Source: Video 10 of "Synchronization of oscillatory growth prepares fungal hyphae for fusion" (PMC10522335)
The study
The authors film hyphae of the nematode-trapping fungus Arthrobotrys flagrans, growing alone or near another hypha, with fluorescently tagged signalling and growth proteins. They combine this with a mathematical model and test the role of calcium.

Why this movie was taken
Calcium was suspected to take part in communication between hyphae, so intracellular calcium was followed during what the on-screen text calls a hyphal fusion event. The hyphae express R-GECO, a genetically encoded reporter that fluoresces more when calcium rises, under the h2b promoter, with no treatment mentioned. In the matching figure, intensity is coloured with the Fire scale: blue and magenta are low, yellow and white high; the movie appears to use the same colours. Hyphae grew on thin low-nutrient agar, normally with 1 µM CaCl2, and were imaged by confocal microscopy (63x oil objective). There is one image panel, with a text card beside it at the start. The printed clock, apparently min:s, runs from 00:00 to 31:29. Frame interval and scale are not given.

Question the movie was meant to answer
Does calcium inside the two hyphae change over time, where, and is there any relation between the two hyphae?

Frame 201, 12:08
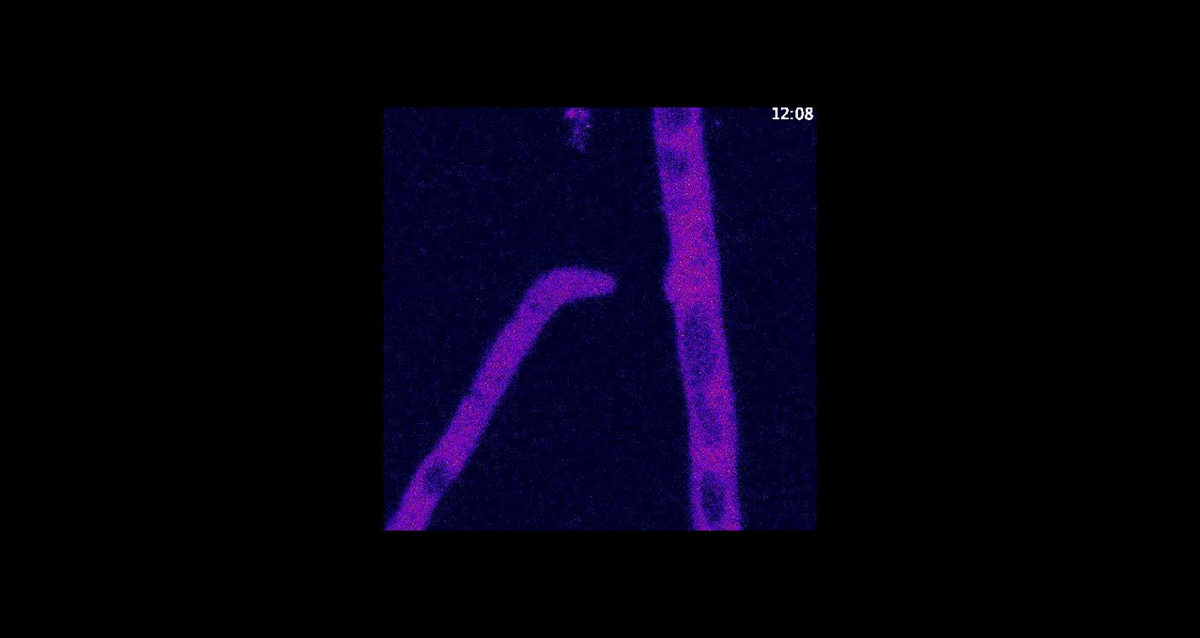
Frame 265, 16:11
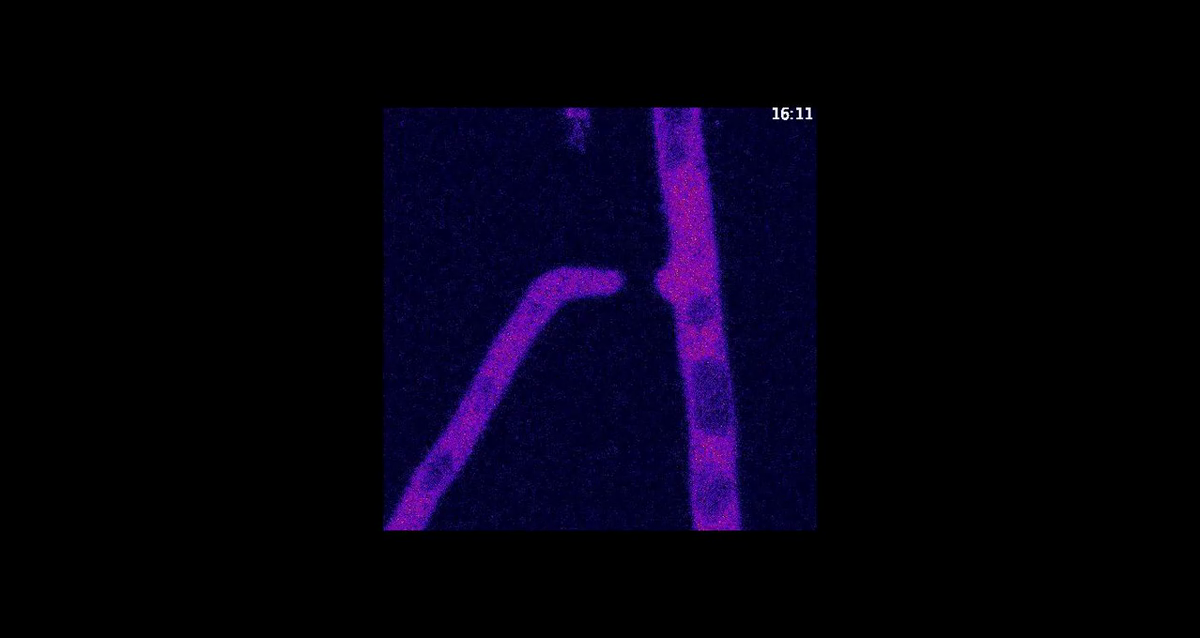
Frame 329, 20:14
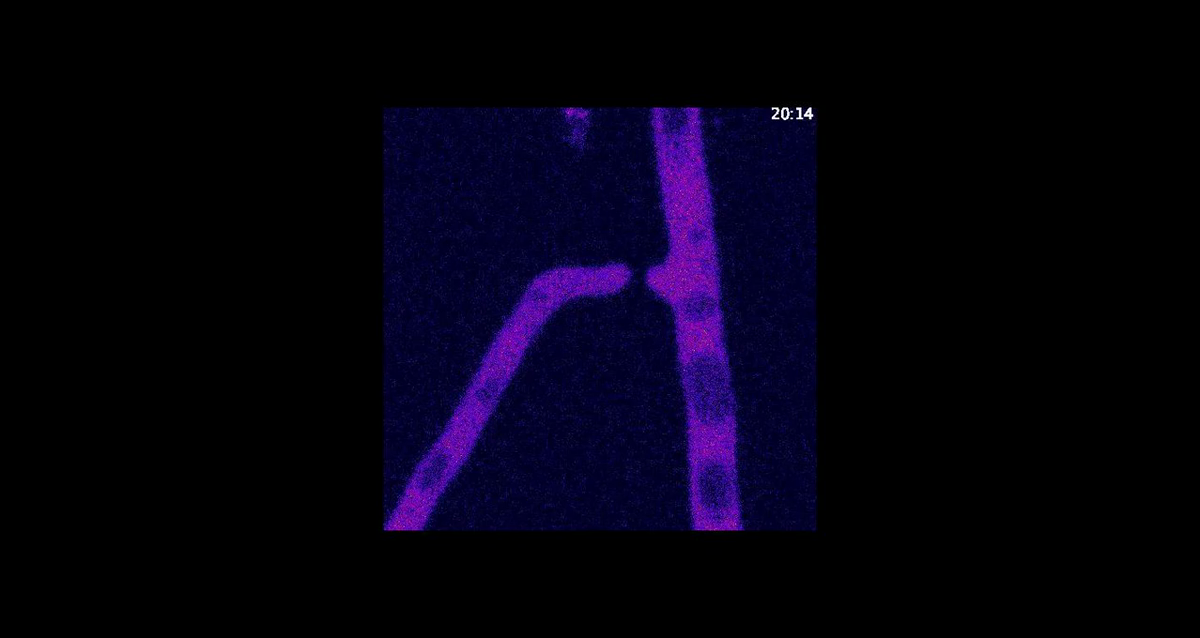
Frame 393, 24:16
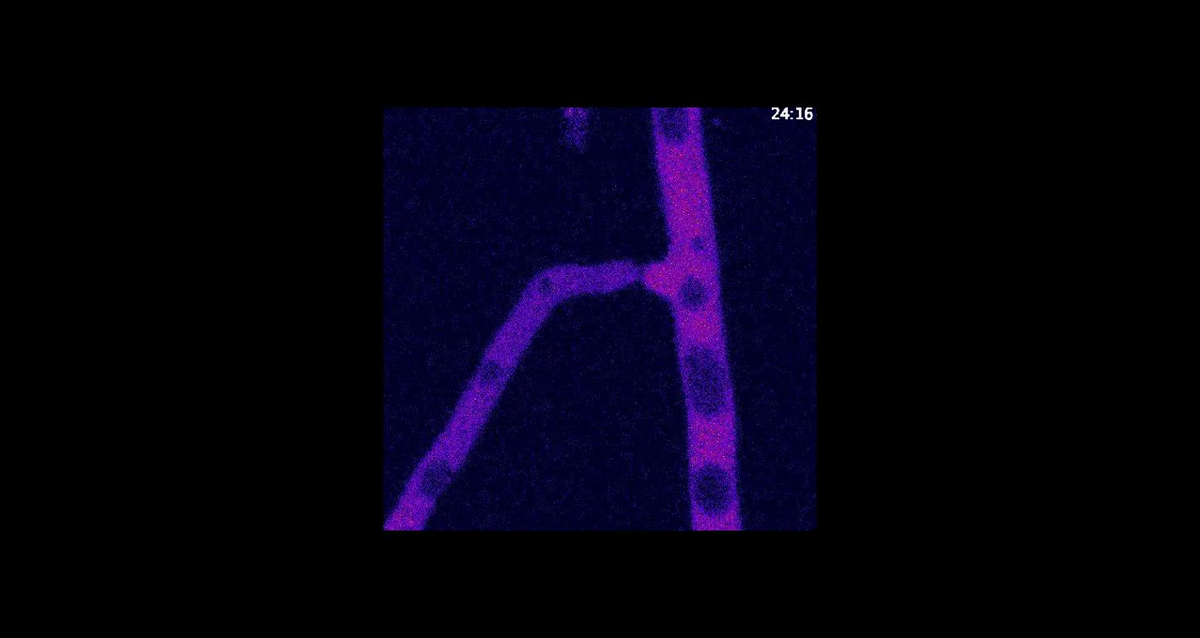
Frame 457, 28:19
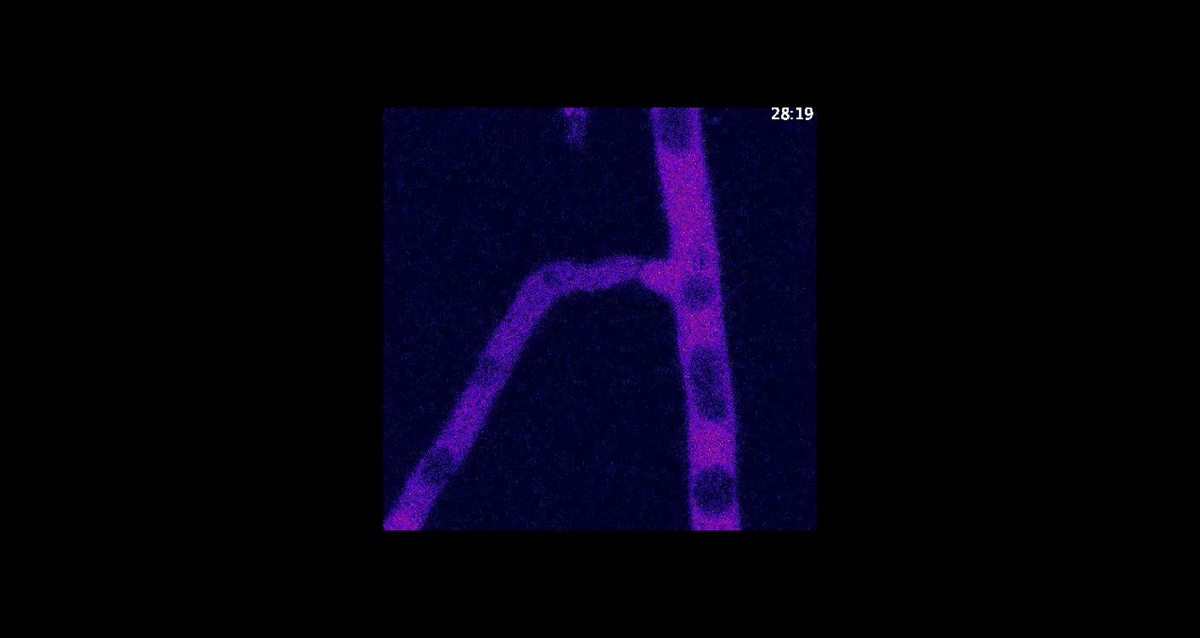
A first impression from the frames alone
The approaching tip stops its calcium pulses before contact, yet keeps growing and does most of the final closing. Frames show clear tip pulses until 16:57, only weak ones near 18:28, 20:21 and 22:00, then none, with falling R-GECO throughout the tip hypha. In the same period the tip turns toward the bud and advances by about a third of its width to make contact. The flank keeps pulsing and is not dimming. Inference: large calcium pulses may not be needed for each step of extension in this tip, or only for the search phase, and the partners may take unequal roles before contact. Established knowledge: calcium pulses are linked to stepwise growth in other fungal hyphae. A drop in reporter or more vacuole in the focal plane could hide small pulses.

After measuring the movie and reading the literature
Approaching fungal tip's calcium pulses fade before contact
In one filmed pair of fusing fungal hyphae, the calcium-reporter pulses of the approaching tip shrink into the noise in the last minutes before touching while the tip keeps growing, but its partner does about as much of the closing, and the paper's own graph already shows the fading.

Two Arthrobotrys hyphae take turns pulsing calcium about every 106 s as a tip approaches a flank that forms a bud. The first reader claimed that the tip falls silent before contact, keeps growing and does most of the final closing.

What is missing comes first. There is one pair, one wavelength, no calcium-insensitive marker and no laser-dose control. My test of growth per pulse gave unstable signs. One-sided silence did not repeat (0 of 1).

The fading is seen. The tip's fractional amplitude stays near 6% until 15 min, then falls to 3.7, 3.0 and 1.2%, while the bud holds about 5.4%. An injected 4% rhythm was recovered at 3.1%, against a noise floor of 1.2%. Regions at three positions agree, so vacuoles are not the cause. But fading is gradual: a full pulse remains at 20.4 min and anti-phase is still -0.70 at 18-21 min.

Growth does not slow: tip speed is 1.8-2.1 px/min to 15 min and 2.3-2.4 after 17 min. The tip does not do most of the closing: 12.8 px against 14.0 px for the bud, or 2.39 against 1.93 px/min by a second method. Edges merge at 23.3 min.

Whether free calcium stops pulsing is untested. The tip dims by 31% and debris by 39%, so reporter is lost. Uniform bleaching would keep fractional amplitude constant, and it does not stay constant; phototoxicity remains possible. At fusion the tip brightens and the bud dims, which fits reporter mixing or calcium mixing.

Video 11 is the only other calcium movie. Before contact at 23.7 min, the left tip's pulses drop to 4.5% and the right's to 2.7%, at or near noise limits of 3.7 and 2.7%, from 9-13% earlier, and both tips keep growing. So 3 of 4 tips in 2 pairs damp; the Video 10 bud does not. ChsB still oscillates above noise but at about half its earlier amplitude, with borderline anti-phase (p about 0.05). That speaks against a clean uncoupling of secretion from calcium.

Fig. 4b already plots the decline and Fig. 4d the Video 11 one; the passages read do not comment. The paper also shows growth without R-GECO pulses in EGTA. The nearest other paper, on Neurospora EOP-1, follows proteins until contact, not calcium.

Verdict: a real, plotted, undiscussed decline of unsettled cause. What is left as new is the pre-contact timing, resting on two pairs. Ratiometric imaging of many pairs would settle it.

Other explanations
1. Reporter loss, dilution or phototoxicity in the scanned tip compartment, the long flank being replenished (35%). For: shaft dims too; shaft amplitude falls early (4.9 to 1.7% by 9-12 min); debris bleaches. Against: fractional loss exceeds baseline loss; Video 11's left tip damps with little dimming. Phototoxicity not excluded.
2. The rhythm becomes faster or irregular, so a 106 s filter misses it (10%). For: the 30-70 s band stays 4.6-4.9% at 15-19 min while 70-150 s falls to 1.6%. Against: by 21-23 min the wide band is also down, 9.5 to 2.6%.
3. Focus or vacuoles (5%). Against: robust ROIs at three positions agree. The figure legend says maximum projection.
Proposed functional meanings (large pulses only for search; unequal roles): untested by this movie. Closing is about equal, and both tips damp in Video 11.

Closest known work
Nearest: PMC10522335 (source, opened): same trace plotted; growth without R-GECO pulses in EGTA. Left over: the pre-contact fade is not discussed.
PMC13075794 (opened): Neurospora EOP-1/SO oscillate until contact and EOP-1 continues at the contact point. Same: anti-phase oscillation before fusion. Differs: protein recruitment, no calcium imaging or pre-contact fade in the passages read.
PMC6455062 (opened): review; SOFT and MAK-2 oscillate throughout chemotropic growth; calcium needed for communication. No calcium fade in the passages read.
PMC12561907 (opened): CSR-3 and low calcium at the fusion pore, after contact.
PMC5962676 (opened): A. nidulans FigA; no match on pulses.
PMC2780775: not in the open collection. Takeshita 2017: not found in the searches. Six searches in all, so absence in print is weakly tested.

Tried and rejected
Full Fire-scale inversion failed (movie is dimmed); red channel used. Tip speed against calcium: |r| 0.3-0.8 with sign and lag changing between windows, so stepwise growth per pulse is untested here. Whole-compartment ROIs in Video 11 lost anti-phase (r -0.54 to 0.07) but kept the late amplitude drop (about 9 to 4.6% left, 8 to 4.2% right). Late Video 11 R-GECO correlation depends on window: -0.11 at 21-24 min, -0.50 at 21-23.6 min, so loss of anti-phase is not claimed. Late ChsB anti-phase r -0.73 is borderline, p about 0.05 against filtered noise. My first draft called ChsB persistence an uncoupling; withdrawn because ChsB also declines. Part of the flank's brightening may be moving vacuoles.

